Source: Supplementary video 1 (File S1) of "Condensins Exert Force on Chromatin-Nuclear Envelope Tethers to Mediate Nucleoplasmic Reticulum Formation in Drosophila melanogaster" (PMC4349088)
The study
The authors use the large, postmitotic polytene nuclei of Drosophila melanogaster third-instar larval salivary glands to ask whether chromatin compaction by condensin II affects the shape of the nuclear envelope. Condensin II activity is raised by overexpressing one subunit, Cap-H2, from a heat shock-inducible GAL4/UAS system.

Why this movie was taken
It is the live-imaging experiment with Cap-H2 induced; a separate movie is the control. Late larvae were heat shocked at 37° for 30 min and kept at room temperature for 30 min, then the glands were dissected and imaged at once in PBS by confocal microscopy. The single grey channel is GFP-Nup107, a tagged nuclear pore protein marking the nuclear envelope; chromatin is not labelled. One panel centred on one nucleus, with part of another signal at the top edge. Z-stacks (2 µm steps) were taken every 3 min for 45 min; the matching figure shows a single z-slice, and the movie probably does too. Features can move between slices. No clock or scale bar is visible in the frames supplied.

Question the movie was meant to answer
What happens to the nuclear envelope over time in a living cell after Cap-H2 induction?

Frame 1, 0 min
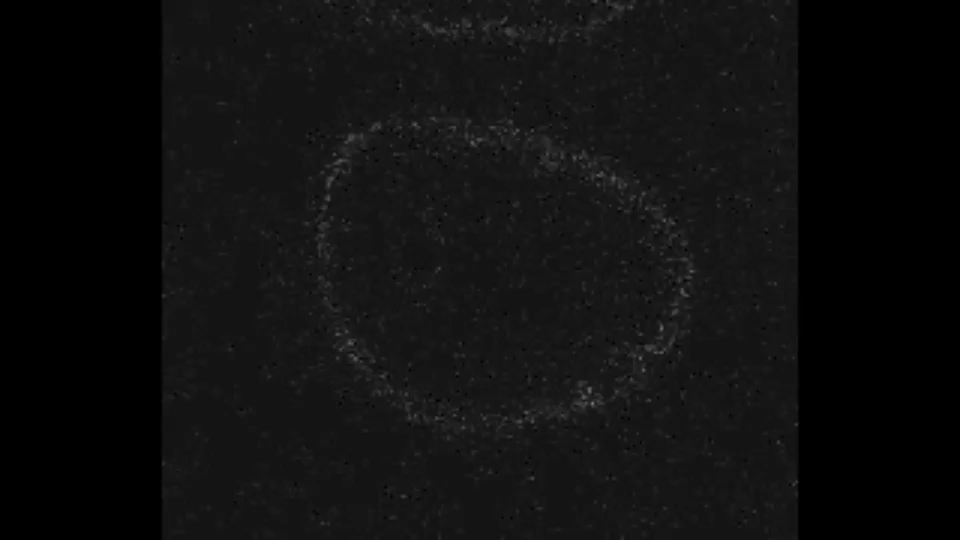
This salivary gland cell left mitosis long ago and has since copied its genome about a thousandfold, packing it into thick polytene chromosomes inside a very large nucleus. Two membranes enclose that nucleus, stabilised by the lamina and pierced by nuclear pores. Nup107 belongs to the stable scaffold of each pore, so GFP-Nup107 traces the envelope itself. In other work, polytene chromosomes contact the envelope at many sites, and condensin II shortens chromatin along its length. If Cap-H2 is limiting, the heat shock should raise condensin II activity, and compacting chromosomes tethered to the envelope could pull it inward. The experiment asks whether that force can reshape an envelope that is not being dismantled for division.

At this point, about half an hour or more after the heat shock ended, the envelope is still a single closed shell: Nup107 forms a dim, grainy but nearly continuous oval, and the nuclear interior has almost no signal. The outline is mostly smooth, with one tighter corner and a slight flattening or shallow dent beside a brighter patch of pores. That could be early deformation or ordinary irregularity; one frame cannot tell. Part of another envelope, probably a neighbouring cell's nucleus, lies close by. Chromatin is unlabelled, so its compaction can only be inferred.

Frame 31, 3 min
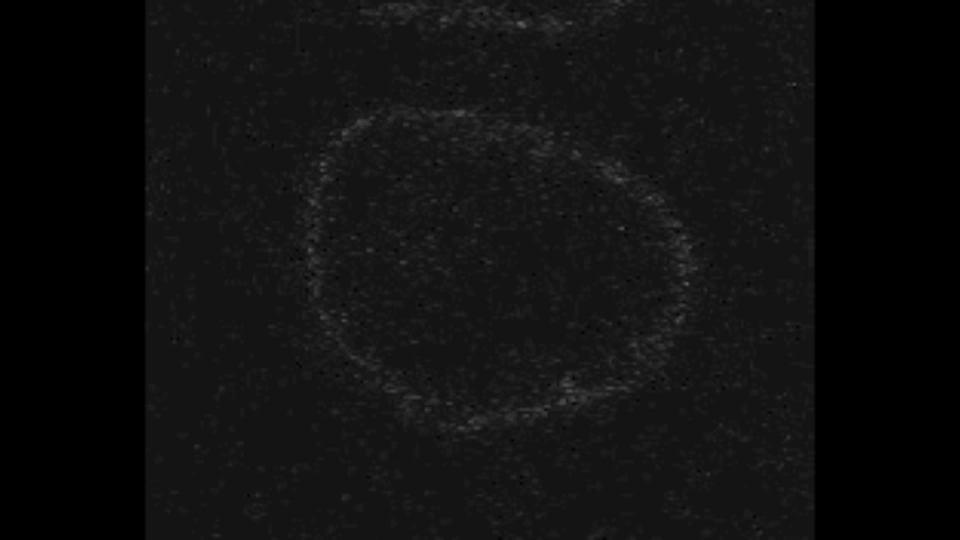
The nucleus keeps its overall form over these three minutes: the envelope stays closed, no fold reaches the interior, and Nup107 remains confined to the rim. The nucleus looks marginally larger only because the panel itself is displayed wider, so this is not evidence of swelling.

The brighter Nup107 patch stays at the same place on the envelope, next to a stretch that is still flattened. Its persistence makes it more likely a real local feature than noise; in other work, pores are held in place by the lamina and drift little. The small uneven stretch beside it has become a smoother, broader band, which could mean slight local movement or an envelope tilted through the optical section.

If condensin II is already compacting the chromosomes, the lamina-supported envelope is probably still resisting the pull, or Cap-H2 is still accumulating. This frame cannot separate the two.

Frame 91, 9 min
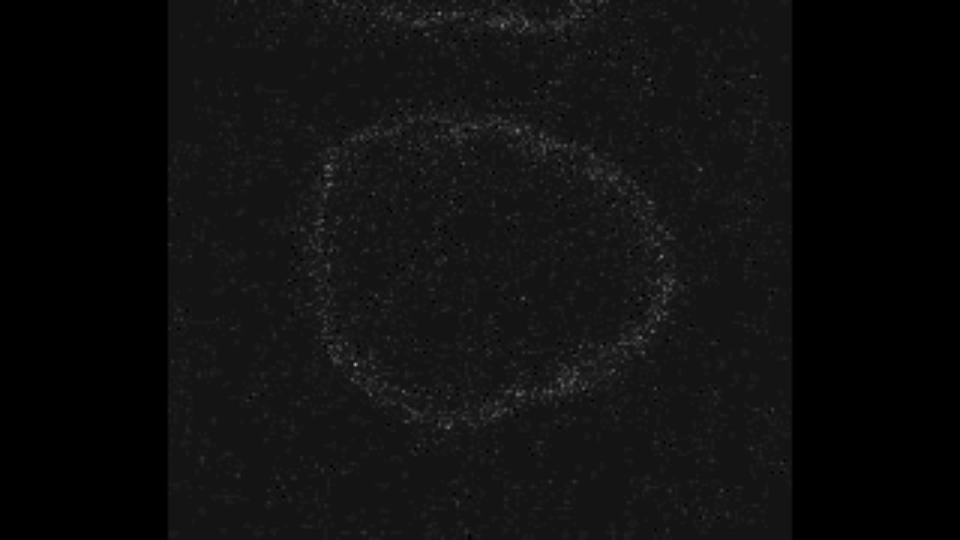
The envelope is still closed, but its curvature is becoming less even. The side of the nucleus next to the tighter corner has straightened, and that corner, still rounded for most of the interval, is now a distinct angle where two flatter stretches meet. The change appears only in the latest time point, so a shift in the optical section could also explain it. If it is real, the lamina-supported shell is probably starting to flatten between stiffer or less strongly pulled points, as expected if compacting chromosomes draw on their attachments unevenly. Slight water loss or pressure from surrounding cytoplasm could do the same.

The nuclear section is also beginning to get smaller. At matched magnification it was the same to about 1–2% through 6 min, and is now about 4% narrower and 5% smaller in area, with its other dimension unchanged. One small step needs to be followed by others before it counts as shrinkage. The bright patch of Nup107 still sits by the flattened stretch opposite, supporting a stable local feature. A faint streak inside the nucleus came and went within one time point, too briefly to call an infolding.

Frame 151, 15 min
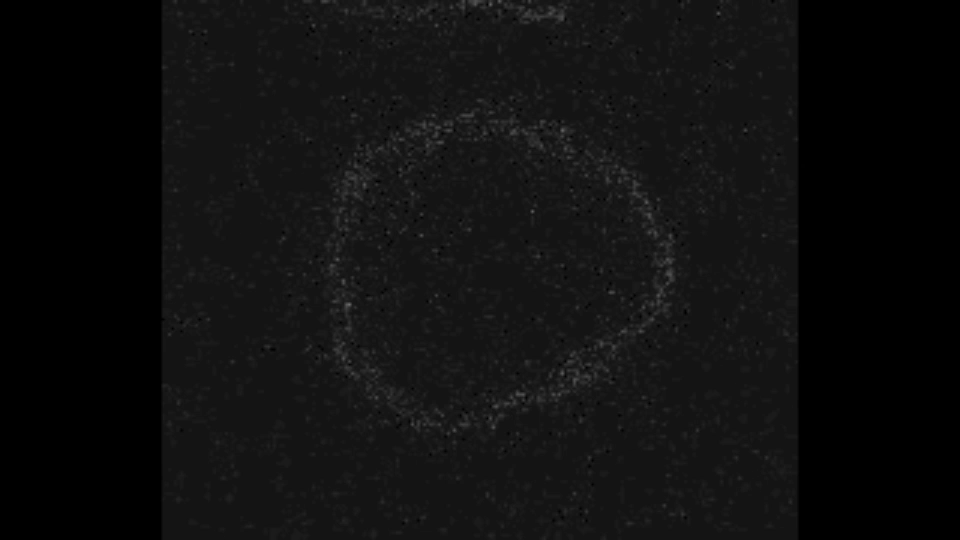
The nucleus is losing its even curvature on the flank that was already flattened, the first shape change here to build on an earlier feature. At 12 min the envelope still bulged as a shoulder beside the brightest Nup107 patch; by 15 min that shoulder has gone, leaving a long, nearly straight stretch and a more pointed end of the nucleus. The small narrowing seen at 9 min has continued: at matched magnification the nucleus is about 5% narrower than then and 8–9% narrower than at the start, while its other dimension is unchanged, so the section has lost about 9% of its area. Compacting chromosomes pulling on their envelope attachments could probably do this, drawing in the weakest-supported stretch while the lamina holds its neighbours, but water loss or a slow turn of the nucleus would also narrow the section.

The sharp angle noted at 9 min had rounded again by 12 min, so it was probably not a lasting deformation.

The neighbouring envelope also shifted and changed outline between 12 and 15 min. Both nuclei could be responding, but gland movement through the optical section would also explain it. Nup107 still forms a closed rim, without a clear infolding.

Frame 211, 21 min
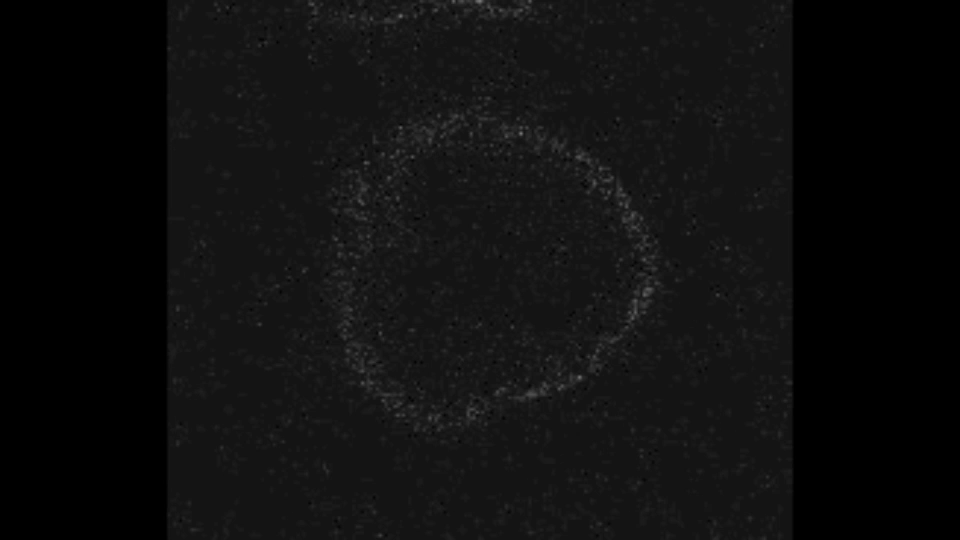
The envelope is bending more locally, though still shallowly and without a deep infolding. The flank stayed nearly straight through 18 min, but by 21 min it bulges slightly toward the pointed end, which is blunter. A small inward step now separates that bulge from the rounded pole beside it. Uneven chromosome pulling could probably do this, with the envelope yielding at one attachment while neighbouring stretches relax outward. The step appears in only one time point, so it needs to persist. The straight flank noted at 15 min was therefore not a stable end state.

The Nup107 patch there, still present at 18 min, has become a thin, crisp line, so its breadth was probably partly envelope lying oblique to the section rather than extra pores. On the opposite side, the rim has broadened into a diffuse band extending inward, which could be a tilted or wrinkling envelope, or a shift in the optical section.

The nuclear section is still getting smaller. At matched magnification it is about 4% narrower than at 15 min and some 11–12% narrower than at the start, and has lost about 14% of its area over four successive steps down. That steadiness makes a real change of size or orientation more likely than chance refocusing. Nup107 remains at the rim, with no sign of envelope breakdown.

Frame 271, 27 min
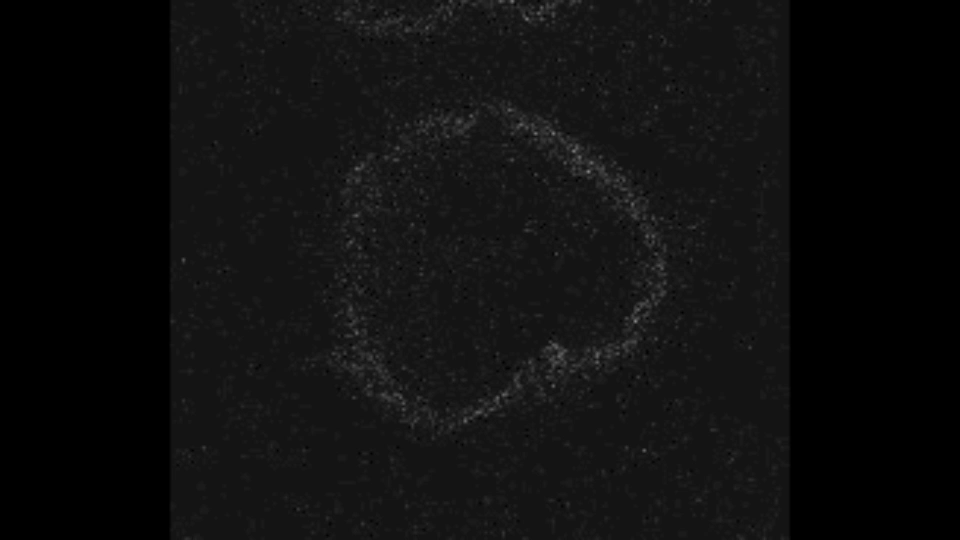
The envelope is now being drawn inward at one point, the clearest local deformation so far. The flank that bulged at 21 min is nearly straight by 24 min, and by 27 min it is concave, with a compact Nup107 spot at the tip of the dent and the pole beside it more pointed. The spot lies at about the position on the envelope where the brighter patch sat until 18 min, so that patch may already have marked a small wrinkle or attachment that now folds. Folding back on itself would stack more pores into the same optical section without any being added.

The nuclear section has held steady since 21 min, still about 12% smaller in area than at the start, so the dent formed without further overall narrowing. That fits compacting chromosomes pulling on a tether, with the lamina bending locally, but envelope left slack by the earlier loss of area could also buckle at a weak place.

The small step of 21 min lay closer to the pole; it was still visible at 24 min but is gone by 27 min, so it was not clearly the start of this dent.

The neighbouring envelope now shows two lobes meeting at an inward notch, so both nuclei may be responding. Osmotic stress in PBS or a shift in focus remains possible, and the dent must persist. The Nup107 rim is slightly brighter than before, by about a third since the start, and essentially complete, with no sign of breakdown.

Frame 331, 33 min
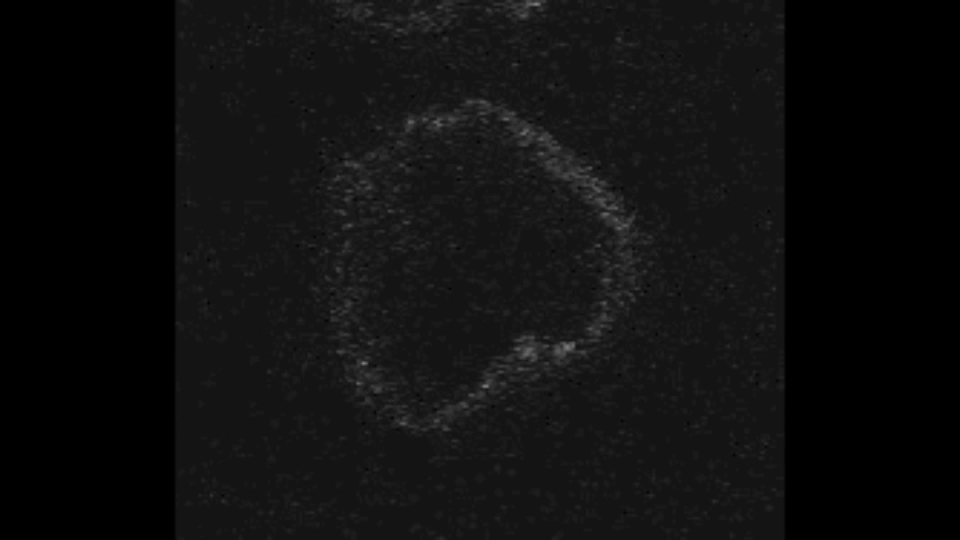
The dent is persisting and now involves a longer stretch of envelope. The Nup107 spot at its tip stays at the same site through 30 min, so the 27 min deformation was not a one-frame artefact. By 33 min a second compact spot sits beside it, away from the pointed pole, and the shoulder there turns more abruptly. The dent has not clearly deepened; it has mainly spread sideways. Two neighbouring attachments under tension could probably do this, or one fold could be cut twice by the optical section; a single slice cannot distinguish them.

The flank across the nucleus from the dent has also straightened, by 30 min, and stays straight at 33 min, making the nucleus more angular. The nuclear section has changed proportion: it began longer across than from pole to pole, and is now slightly longer from pole to pole, with about 14% less area than at the start. Loss along one axis with a gain along the other argues against uniform shrinkage, but rotation or osmotic buckling remains possible.

The Nup107 rim has brightened along the dented flank and the straight one, while the side away from the dent has hardly changed and stays diffuse, probably from tilt. The neighbouring envelope, still notched, is brighter too, so this is not specific to the fold. Pores show no sign of dispersing.

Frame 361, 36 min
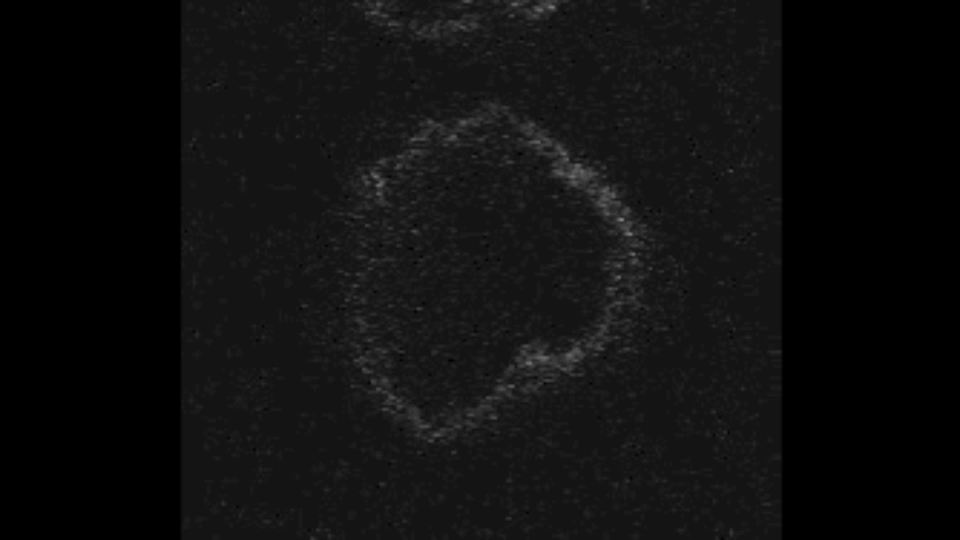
The dent is holding for a fourth time point, and the envelope there is now one continuous fold. The two Nup107 spots seen at 33 min are joined by a curved rim, with the inward tip still at the original site. This favours a single fold cut differently by the optical section over two separate pulling points. The envelope turns more sharply at the tip, but the dent is not measurably deeper, as expected if a tethered point holds while the envelope around it relaxes.

The pole beside the dented flank has sharpened from a rounded curve to an angle between two straighter stretches. Probably the lamina-supported envelope is being drawn taut between points, although a shifted section could also do this. The opposite straight flank is unchanged in shape, with a locally brighter Nup107 patch, and a new small spot marks the corner across the nucleus from the dent; neither is yet a clear fold.

The nuclear section is narrowing again: it is some 3–5% narrower than at 33 min and no shorter, which brings the loss of area since the start to about 17%. A nucleus that narrows without shortening is being reshaped or turned, not simply scaled down. More of the neighbour's lobed envelope is in view, probably through drift.

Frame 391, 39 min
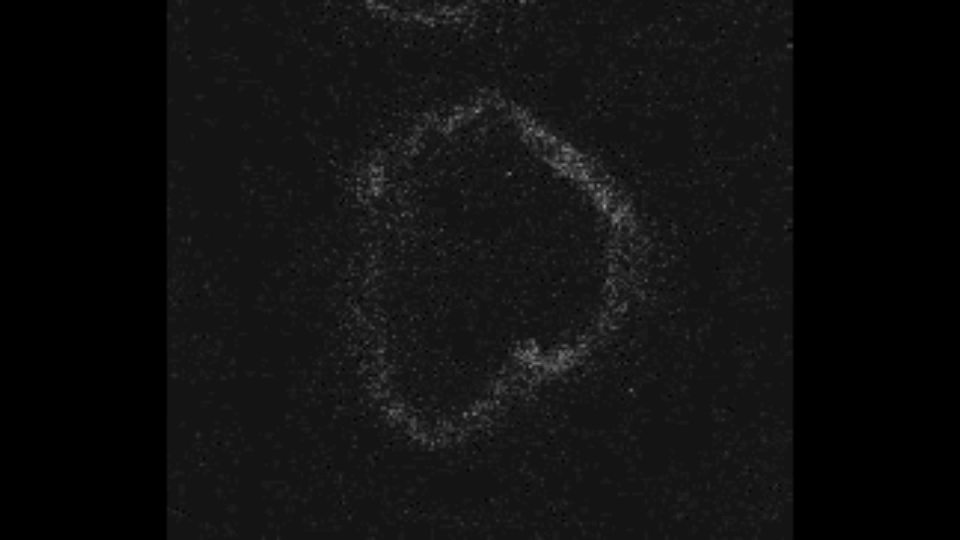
The envelope is holding its inward fold rather than deepening it. The compact Nup107 spot at the fold's tip is at the same site for a fifth time point, still joined by a curved rim to the shoulder beside it. A fixed site fits a chromosome tether under sustained tension, probably now balanced by the lamina's resistance, although a passive buckle could persist too.

Elsewhere the shell is still adjusting. The end that sharpened at 36 min is rounded again, so that angle was not a lasting deformation. The straight flank across from the fold persists and now meets the next stretch at a clearer corner, where the envelope turns into a flatter, hazy stretch that probably lies oblique to the section. The spot at the opposite corner also persists, without a clear fold.

The nucleus has become more elongated because it is still narrowing: it is a few per cent narrower than at 36 min at unchanged length, and its section is about 20% smaller in area than at the start. Water loss, directional tension or slow rotation could each contribute; one slice cannot tell them apart. Nup107 stays at the rim, patchy on the side away from the dent, with no sign of envelope breakdown.

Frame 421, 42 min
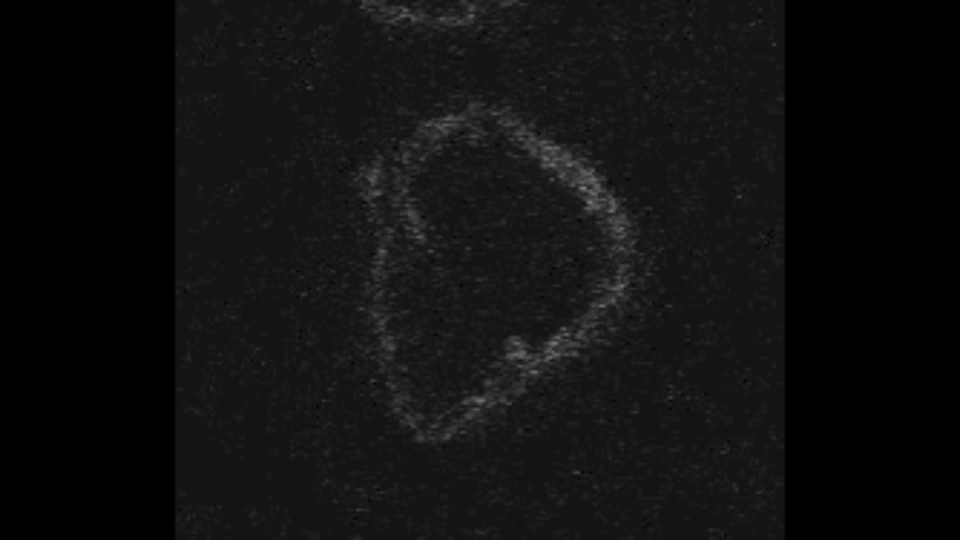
The envelope now appears to fold into the nucleus at a second site, opposite the old dent. Beside the corner where a Nup107 spot appeared at 36 min, the rim from the neighbouring rounded end runs inward as a short strand, while an outer layer continues from the spot along the side. This is the best candidate so far for a true infolding, because the strand is joined to the rim and carries pores. Tethered chromosomes shortening inside could probably draw in such a sheet. It appears in only one time point, though, and this side was hazy before, so the section may simply now cut an existing fold more squarely.

The first fold's Nup107 tip persists for a sixth time point, now as a small knob just inside a flank that looks straighter. The hollow is not measurably shallower, so this is more likely the fold closing up or being cut differently than relaxing. The end that rounded at 39 min is sharp again, so its shape probably depends on focus.

The nucleus keeps narrowing without shortening. Its section is about 7% smaller than at 39 min and a quarter smaller than at the start, too large and too steady a loss to dismiss as measuring error, though rotation or a move toward the top or bottom of the nucleus could produce part of it. The Nup107 rim is now about twice as bright as at 0 min.

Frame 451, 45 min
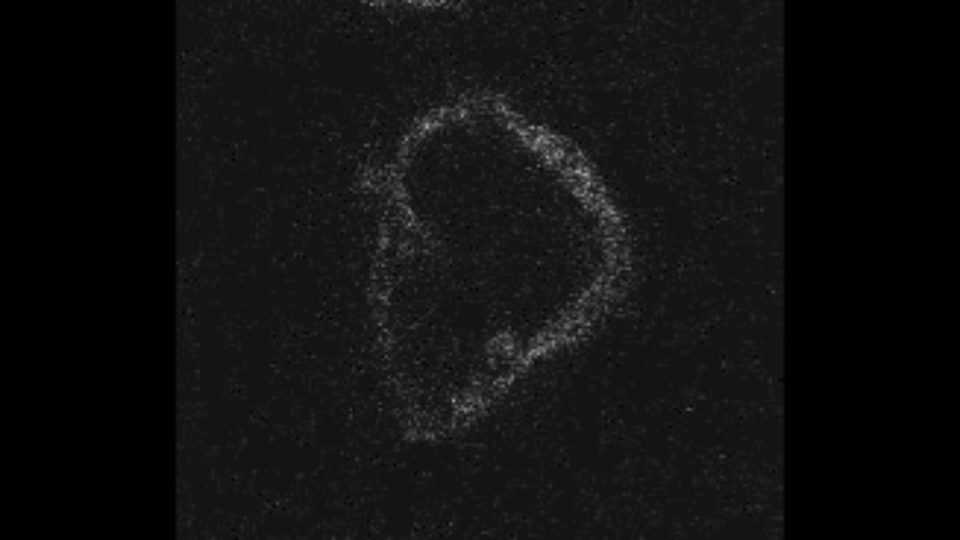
The envelope now holds two folds on opposite sides of the nucleus, and the second has passed its first test of persistence. The Nup107-bearing strand is still joined to the rounded end's rim and still runs inward from the same corner. A faint haze now links its tip back toward the outer layer, probably an infolded sheet lying oblique to the section.

The first fold also looks more like an infolding. Its knob has widened into a small ring with a dimmer centre lying just inside the rim, as a pore-lined pocket cut across would show.

The nucleus is at its smallest so far. It is a further 5% or so narrower than at 42 min at about the same length, and its section has lost about 30% of its area since 0 min, so local folding accompanies an overall narrowing instead of replacing it. Envelope left over as the section shrinks would have to go somewhere, so folding could partly be slack gathering as well as tethers pulling.

The whole Nup107 rim has brightened further, to about two and a half times its starting level, while the background hardly changed. Crowding of pores, more oblique envelope in the slice or more tagged protein could each add to this. Nup107 stays at the envelope, with no sign of breakdown. Condensin-driven tension on tethered chromosomes could probably cause the folds, but chromatin is unlabelled, and excluding PBS or dissection effects needs the control.

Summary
This polytene nucleus is enclosed by an envelope that the lamina supports and, in other work, chromosomes contact at many sites (PMC3961273). Raising Cap-H2 should activate condensin II and compact the chromosomes along their length (PMC4426367), which could pull on those contacts.

At 0 min Nup107 outlines a mostly smooth oval, flattened beside a brighter patch. That flank straightened by 15 min and was dented by 27 min, with a compact Nup107 spot at the dent's tip, close to where the patch had been. The spot persisted through 42 min and by 45 min was a small ring just inside the rim. A second, strand-like fold appeared on the opposite side at 42 min and remained at 45 min.

The section also shrank. It was stable through 6 min, lost about 14% of its area by 21 min, held until about 33 min, then fell to about 30% below its starting area by 45 min. It became about a quarter narrower but roughly 9% longer along the other axis. From about 27 min the Nup107 rim brightened, ending about two and a half times brighter. Nup107 stayed at the envelope throughout, so pores did not visibly disperse as in mitotic breakdown.

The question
After Cap-H2 induction, the envelope goes from a mostly smooth oval to a smaller, narrower, angular section with apparent infoldings, while Nup107 still outlines it. The movie answers this partly. Narrowing begins before the first clear dent. The first fold is well supported because it persists from 27 to 45 min. The second rests on 42 and 45 min only, and a shifted or turning optical section could contribute to both the folds and the narrowing. The movie does not show the cause: chromatin is unlabelled, and dissection, PBS or heat shock could also deform the nucleus.

Two companion movies help, though I could not confirm which conditions they show. In one, a nucleus that starts with a wrinkled rim widens, and its section grows about 15%, so shrinkage is not inevitable in these recordings. In the other, a nucleus becomes concave on one flank and its rim brightens about twofold, as here. One nucleus per movie cannot settle attribution to Cap-H2.

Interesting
1. The first fold formed where a brighter Nup107 patch had sat until 18 min, at nearly the same position around the rim. A weak lamina region, strong chromosome attachment or small existing wrinkle there could predispose it to fold. Confidence is moderate for the shared position, since the patch was not evident at 21 and 24 min, and low for the cause. Imaging lamin, chromatin and Nup107 together in three dimensions, before and after induction, would test this.

2. The section narrowed while lengthening slightly, losing about 30% of its area. This could reflect directional tension, volume loss, or rotation of the nucleus. Because narrowing came first, some folding may be slack envelope gathering. I am fairly sure of the narrowing, but unsure of its cause. Full-stack volumes in isotonic medium, with and without Cap-H2, would separate these.

3. Nup107 brightened around the whole rim, most along the flank across the nucleus from the first fold, which also became broader, and the neighbour's envelope roughly doubled by 33–36 min. The background barely changed, which argues against a simple rise in detector gain. A smaller envelope could crowd its pores, but a 30% smaller section seems too little to explain all of it, so more oblique envelope, a shallower imaging depth or more tagged protein is likely to add. Confidence in the brightening is high, and in any cause low. Electron microscopy of pore density, with a membrane marker imaged alongside, would show whether pores concentrate.

